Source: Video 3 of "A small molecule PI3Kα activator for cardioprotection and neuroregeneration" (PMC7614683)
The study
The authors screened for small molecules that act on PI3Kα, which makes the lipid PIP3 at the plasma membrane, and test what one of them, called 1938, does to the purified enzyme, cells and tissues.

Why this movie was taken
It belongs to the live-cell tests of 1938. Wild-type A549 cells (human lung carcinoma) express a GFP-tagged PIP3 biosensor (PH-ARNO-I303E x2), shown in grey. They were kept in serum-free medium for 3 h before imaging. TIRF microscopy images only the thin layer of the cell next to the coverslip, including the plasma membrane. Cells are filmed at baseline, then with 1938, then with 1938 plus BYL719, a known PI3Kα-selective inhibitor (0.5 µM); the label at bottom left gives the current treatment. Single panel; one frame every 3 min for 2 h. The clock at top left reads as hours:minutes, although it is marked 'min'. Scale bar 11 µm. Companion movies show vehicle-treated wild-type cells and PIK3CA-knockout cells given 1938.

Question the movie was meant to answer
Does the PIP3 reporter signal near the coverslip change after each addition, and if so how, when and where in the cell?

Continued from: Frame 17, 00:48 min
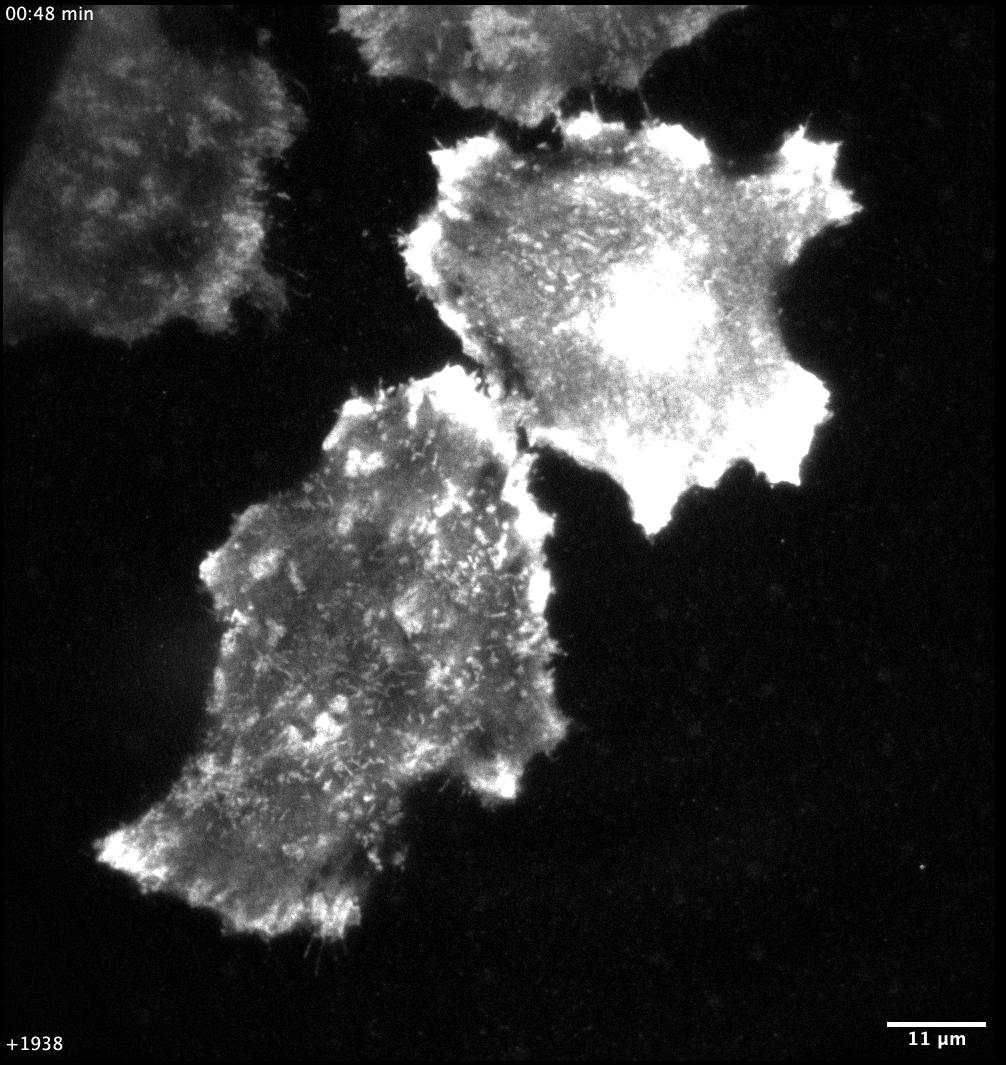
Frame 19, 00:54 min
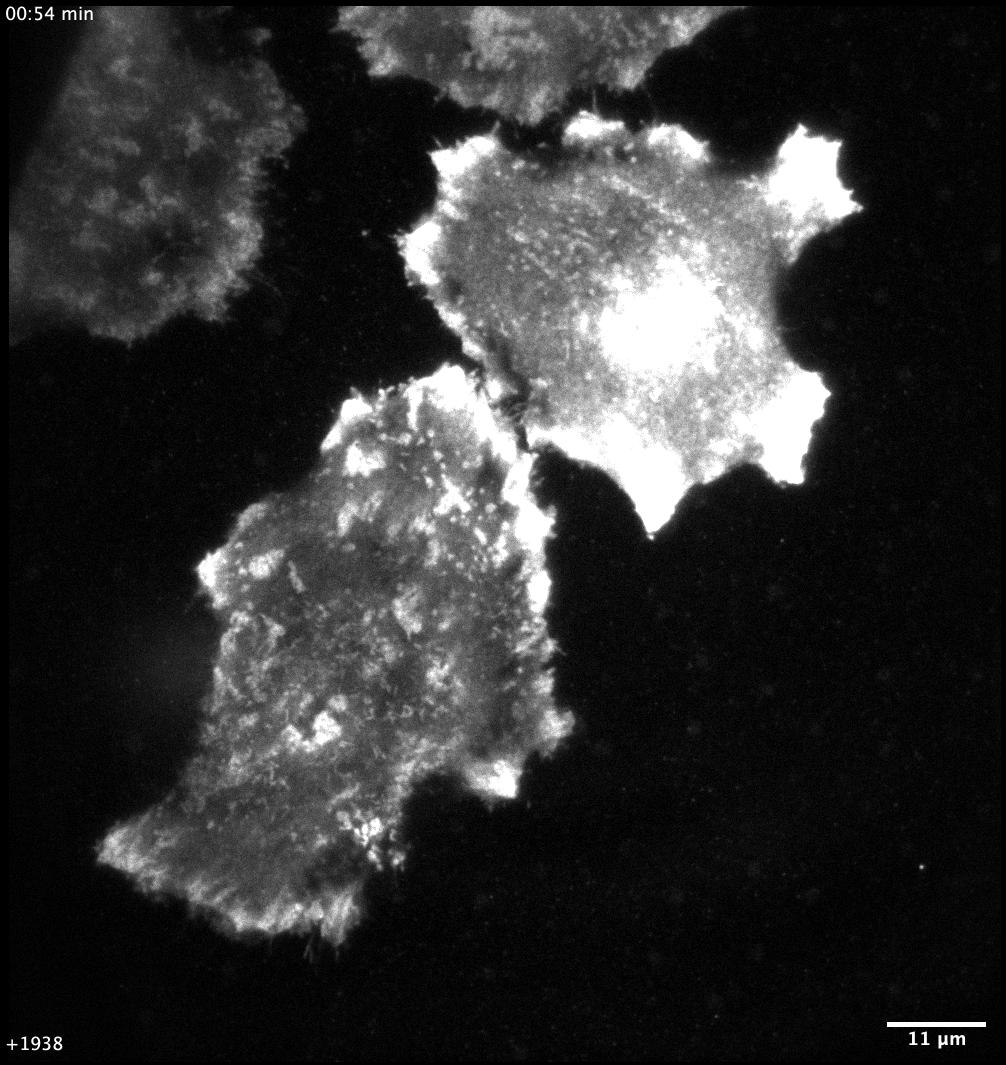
With 1938 still present, the cells keep reorganising where PIP3 reporter collects, and its level over the angular, lower and upper-left cells begins to slip from the earlier peak. The angular cell refills its far protrusion almost uniformly by 00:54, while its lower margin, still a broad band at 00:51, thins between the two saturated corners. Because these regions change in opposite directions in one cell, a whole-cell change in PI3Kα activity, focus or bleaching cannot alone explain them. The protrusion has now filled and faded repeatedly with little change in outline, so local synthesis and removal may fluctuate there, although membrane lifting and resettling could look similar.

The lower cell loses many of the fine dots and rods inside its body, which makes stable adhesions less likely for those, and gathers a new cluster of bright spots beside its lower concave edge, perhaps folds or vesicles. Its tail tip dims. The upper-left cell completes its lobe's withdrawal and holds less reporter. Vehicle cells lose only about 1% over the same minutes, so this slip probably reflects removal gaining on synthesis rather than bleaching alone.

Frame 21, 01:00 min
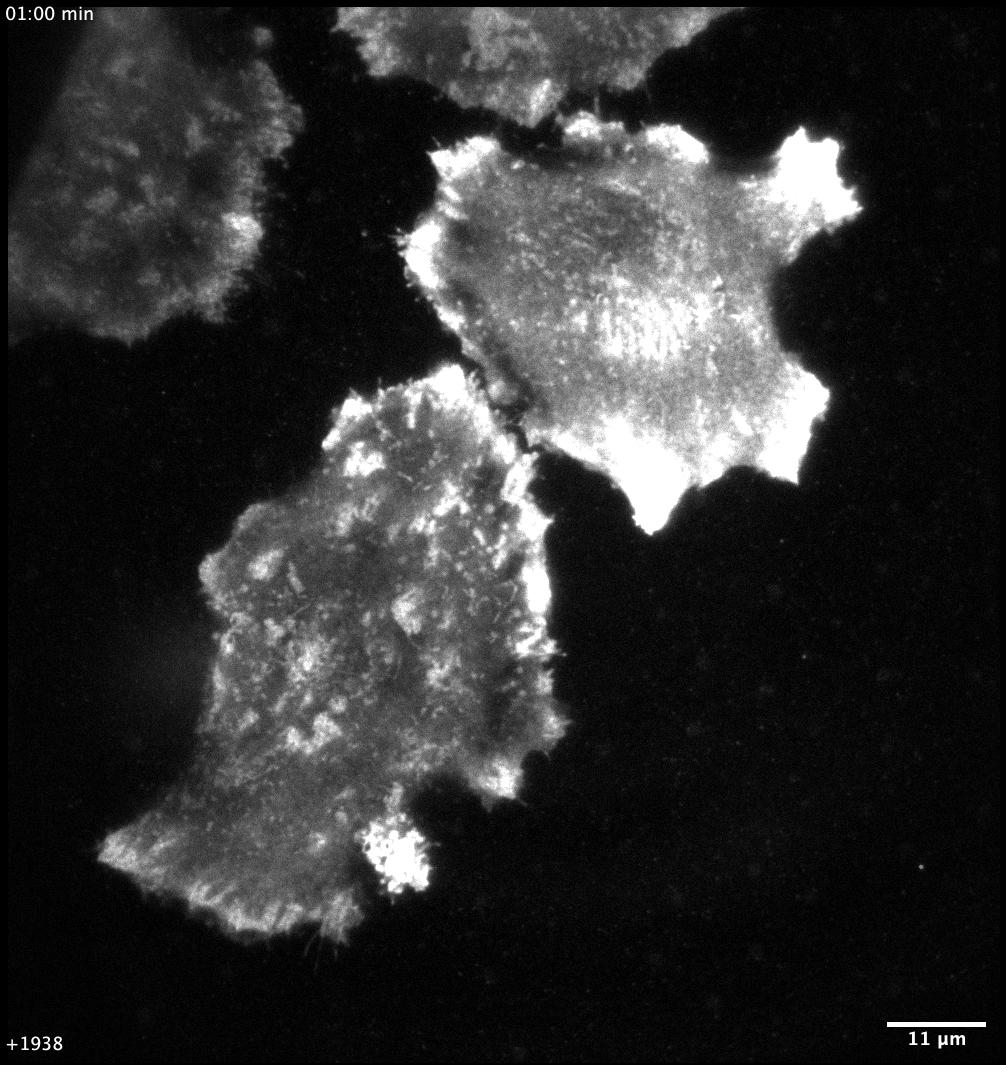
With 1938 still present, the lower cell forms a small, reporter-dense outgrowth at its concave edge. The cluster there grows only slightly until 00:57, then by 01:00 pushes into the notch as a lobe about 7 µm across and 10 µm long, packed with bright dots and short rods. PIP3 is known to promote Rac-driven actin ruffling, so this is probably a ruffle, but crumpled membrane would also put more lipid into the TIRF layer, and the brightness need not mean denser PIP3. Most of the remaining outline holds still.

The angular cell steadily loses its saturated central patch, exposing parallel streaks, while its corners and lower band stay bright. The fall precedes BYL719, so it reflects local PIP3 removal or membrane lifting rather than inhibition. The streaks probably follow adhesions or membrane folds that saturation had hidden.

The upper-left cell regains a bright edge patch by 01:00, so its response had not simply faded for good.

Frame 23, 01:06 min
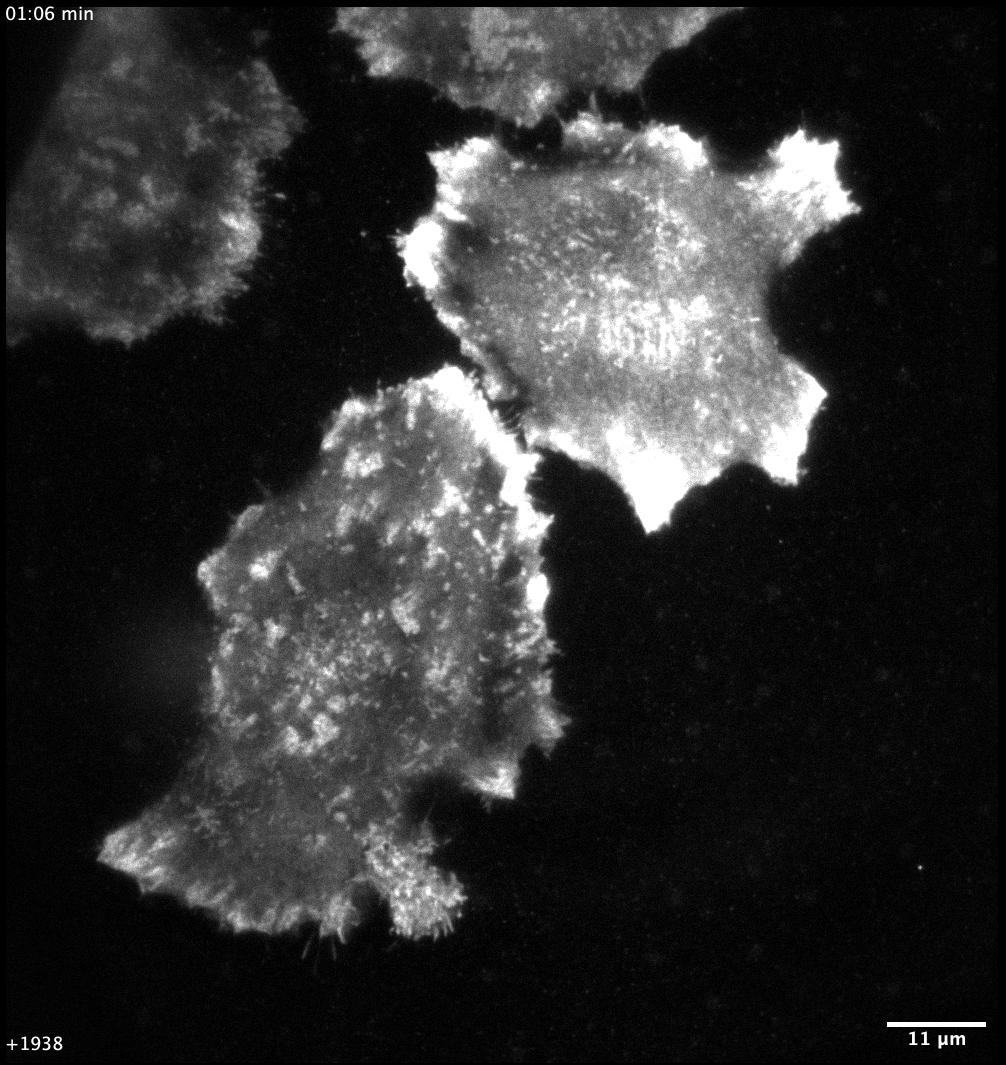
With 1938 still present, the lower cell pushes its small outgrowth about 5 µm farther into the open space, nearly all of it by 01:03. It then stalls as its saturated core dims, and by 01:06 separate dots and short rods fill the lobe, with fine spikes at its front. Crumpled membrane probably flattened as the lobe spread, reducing the lipid per area in the TIRF layer. Falling local PIP3 or lifting membrane could look the same. This supports the earlier caution that the lobe's brightness need not mean denser PIP3, and the protrusion remains local rather than whole-cell spreading.

The lower cell also joins its reporter into a continuous band beside the angular cell, while its rim farther from the contact thins. The angular cell's far protrusion again loses its uniform fill and its upper lobes dim, but its lower corners stay saturated. PIP3 synthesis and removal thus still appear locally unsettled before BYL719.

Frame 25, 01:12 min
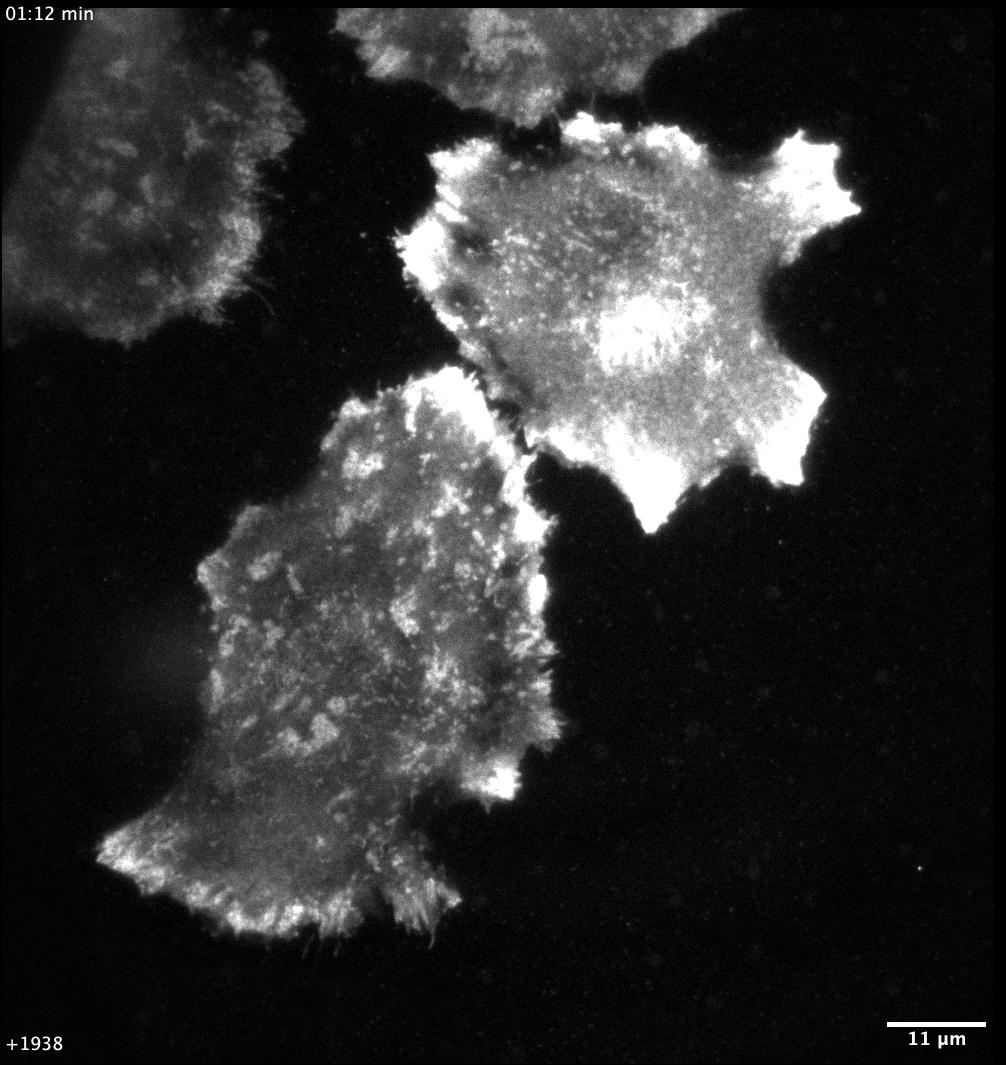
With 1938 still present, the angular cell regains PIP3 reporter in its central patch, mostly by 01:09, covering many of the parallel streaks that had been exposed. By 01:12 the patch is more compact but still saturated. Its return to the same place shows that the earlier loss was reversible, so a lasting structure probably underlies it while local PIP3, or closeness to the glass, fluctuates. The far protrusion fills over the same 3 min, then loses some signal at its base, while the lower corners stay saturated.

The lower cell does not sustain its outgrowth. The lobe's front barely moves, but by 01:12 it narrows and dims, and radial streaks and spikes largely replace its dots. This fits a ruffle collapsing or thinning, with the spikes probably filopodia or retraction fibres. The neighbouring tail margin and the tip facing the angular cell strengthen meanwhile, so the lobe's fading is local rather than a general loss of PI3Kα activity.

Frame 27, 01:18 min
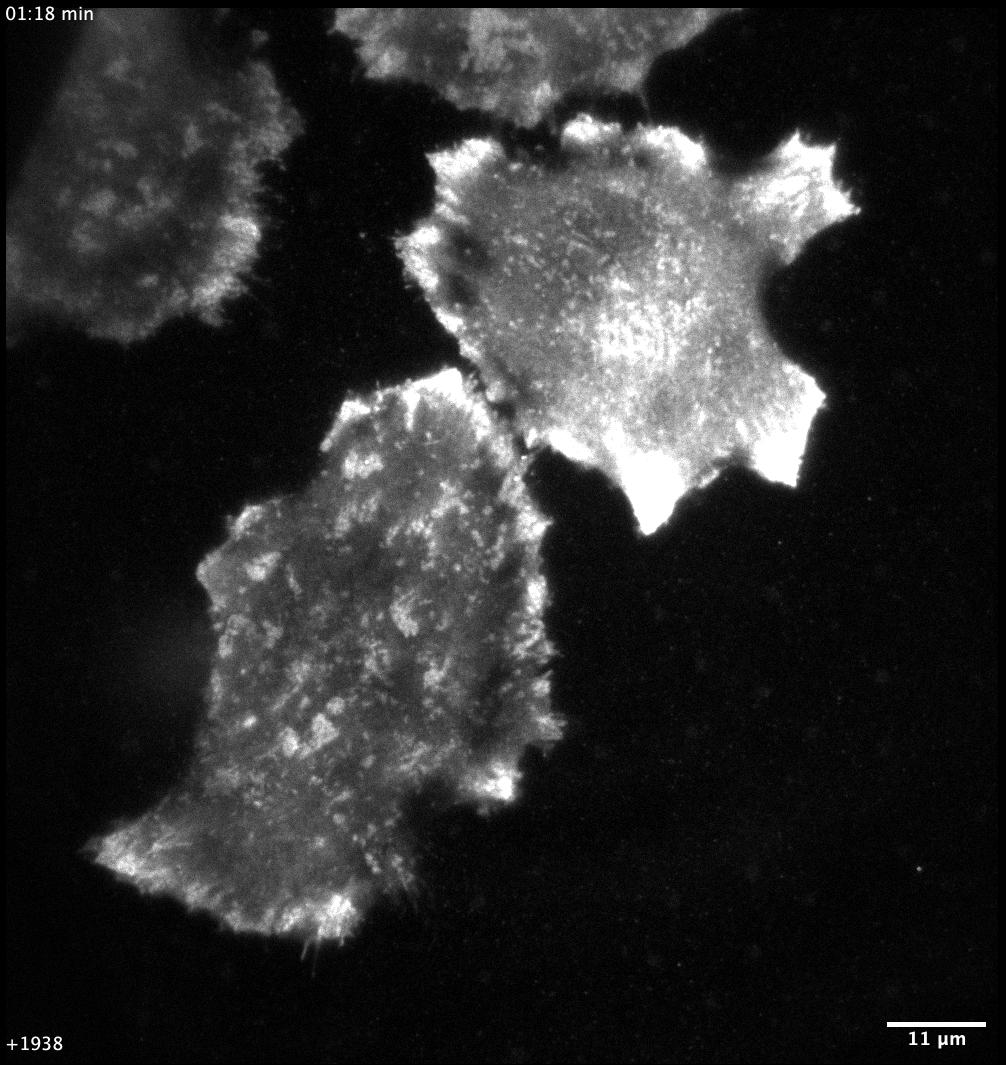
With 1938 still present, the lower cell withdraws its outgrowth. The lobe shortens and dims by 01:15, and by 01:18 only scattered dots and faint radial threads mark its place. Threads left as the edge pulls back favour retraction fibres over filopodia. As the lobe goes, reporter gathers at the adjacent tail corner, perhaps where membrane folds or a new ruffle forms. The band facing the angular cell meanwhile breaks into dimmer patches.

The angular cell again loses saturation in its central patch, re-exposing parallel streaks, and its far protrusion changes from uniform fill to streaks mainly between 01:15 and 01:18. Its upper lobes dim too, yet its lower corners stay saturated. This precedes BYL719, so it probably reflects PIP3 removal outpacing synthesis at these sites, or membrane lifting. The upper-left cell's edge patch strengthens over the same interval, so the dimming is not a uniform loss across the field. The coming inhibitor response must be distinguished from these swings.

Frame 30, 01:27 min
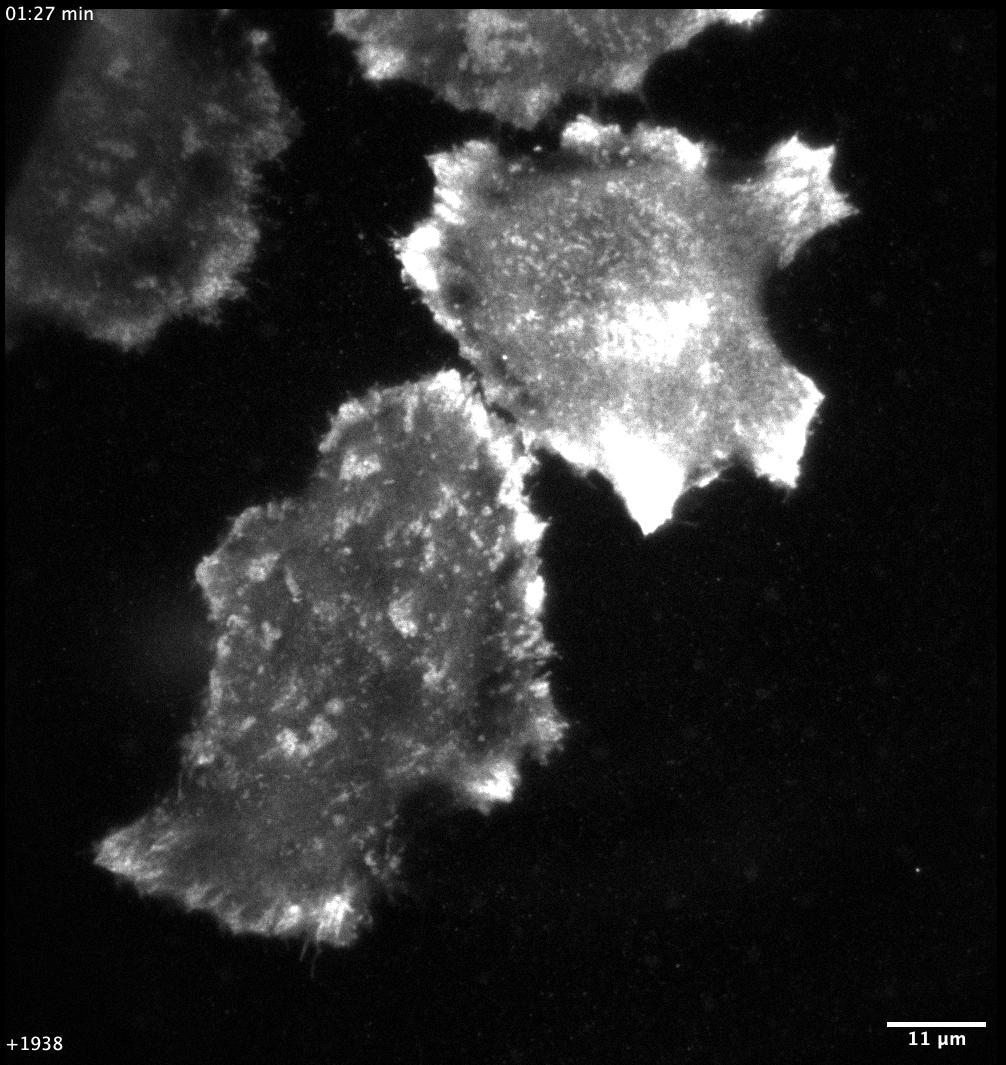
With 1938 still present, nearly an hour after its addition, the cells still carry extra PIP3 reporter, but much of the early gain has gone. The angular cell stands about 50% above baseline and the lower cell about 33%, against peaks above 80% at 00:45; the lower cell's deep interior is almost back to baseline while its margins stay clearly raised. Vehicle cells lose only 2 to 3% over that time, so bleaching alone is an unlikely cause. Feedback on PI3Kα, faster phosphatase removal, loss of compound or internalised lipid could each contribute.

Reporter also keeps moving between sites. The angular cell's central patch fills by 01:21, falls back to streaks by 01:24 and refills by 01:27. Local PIP3 balance or membrane height can therefore change within 3 min, and filming at this rate may miss faster swings. Its corner facing the upper-left cell strengthens as the patch dims, which argues against focus alone.

The lower cell regains a saturated rim below the contact from 01:21 onward, while its tip facing the angular cell dims. One curved thread left by its withdrawn lobe shows most clearly at 01:21, breaks into beads by 01:24 and is gone by 01:27, further favouring retraction fibres. The upper-left cell's edge patch fades by 01:24, as the upper cell brightens at its edges, so local regulation continues alongside the general decline. Outlines barely move.

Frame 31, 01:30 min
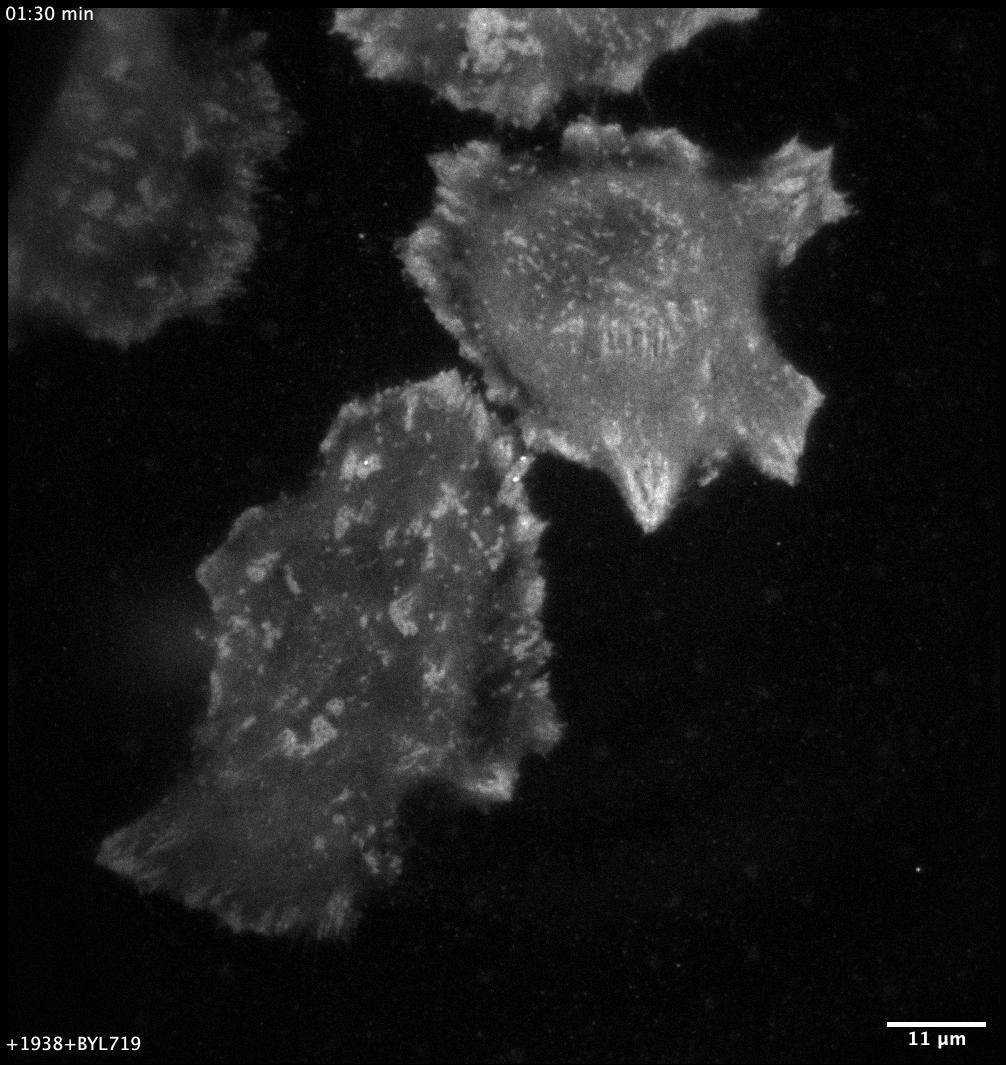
With BYL719 added, all visible cells lose PIP3 reporter from their bases within one 3-min interval, so the accumulation under 1938 probably required continuous PI3Kα activity. BYL719 is known to occupy the enzyme's ATP site; with synthesis blocked, phosphatases such as PTEN would quickly clear existing PIP3 and free the reporter into the cytosol. The angular cell's lower corners, saturated for an hour, dim enough to reveal internal striations, and its central patch falls back to parallel streaks. The lower cell loses its bright rim and tail corner. Unlike the earlier local swings, these losses are simultaneous, while outlines barely move, so retraction does not explain them.

The angular cell's streaks and many of the lower cell's interior clusters remain, and look sharper, which argues against defocus. They resemble the baseline pattern, supporting the view that it largely marks adhesions or close-contact membrane rather than PI3Kα-made PIP3, although remaining PIP3 cannot be excluded. Later frames must show whether the loss lasts.

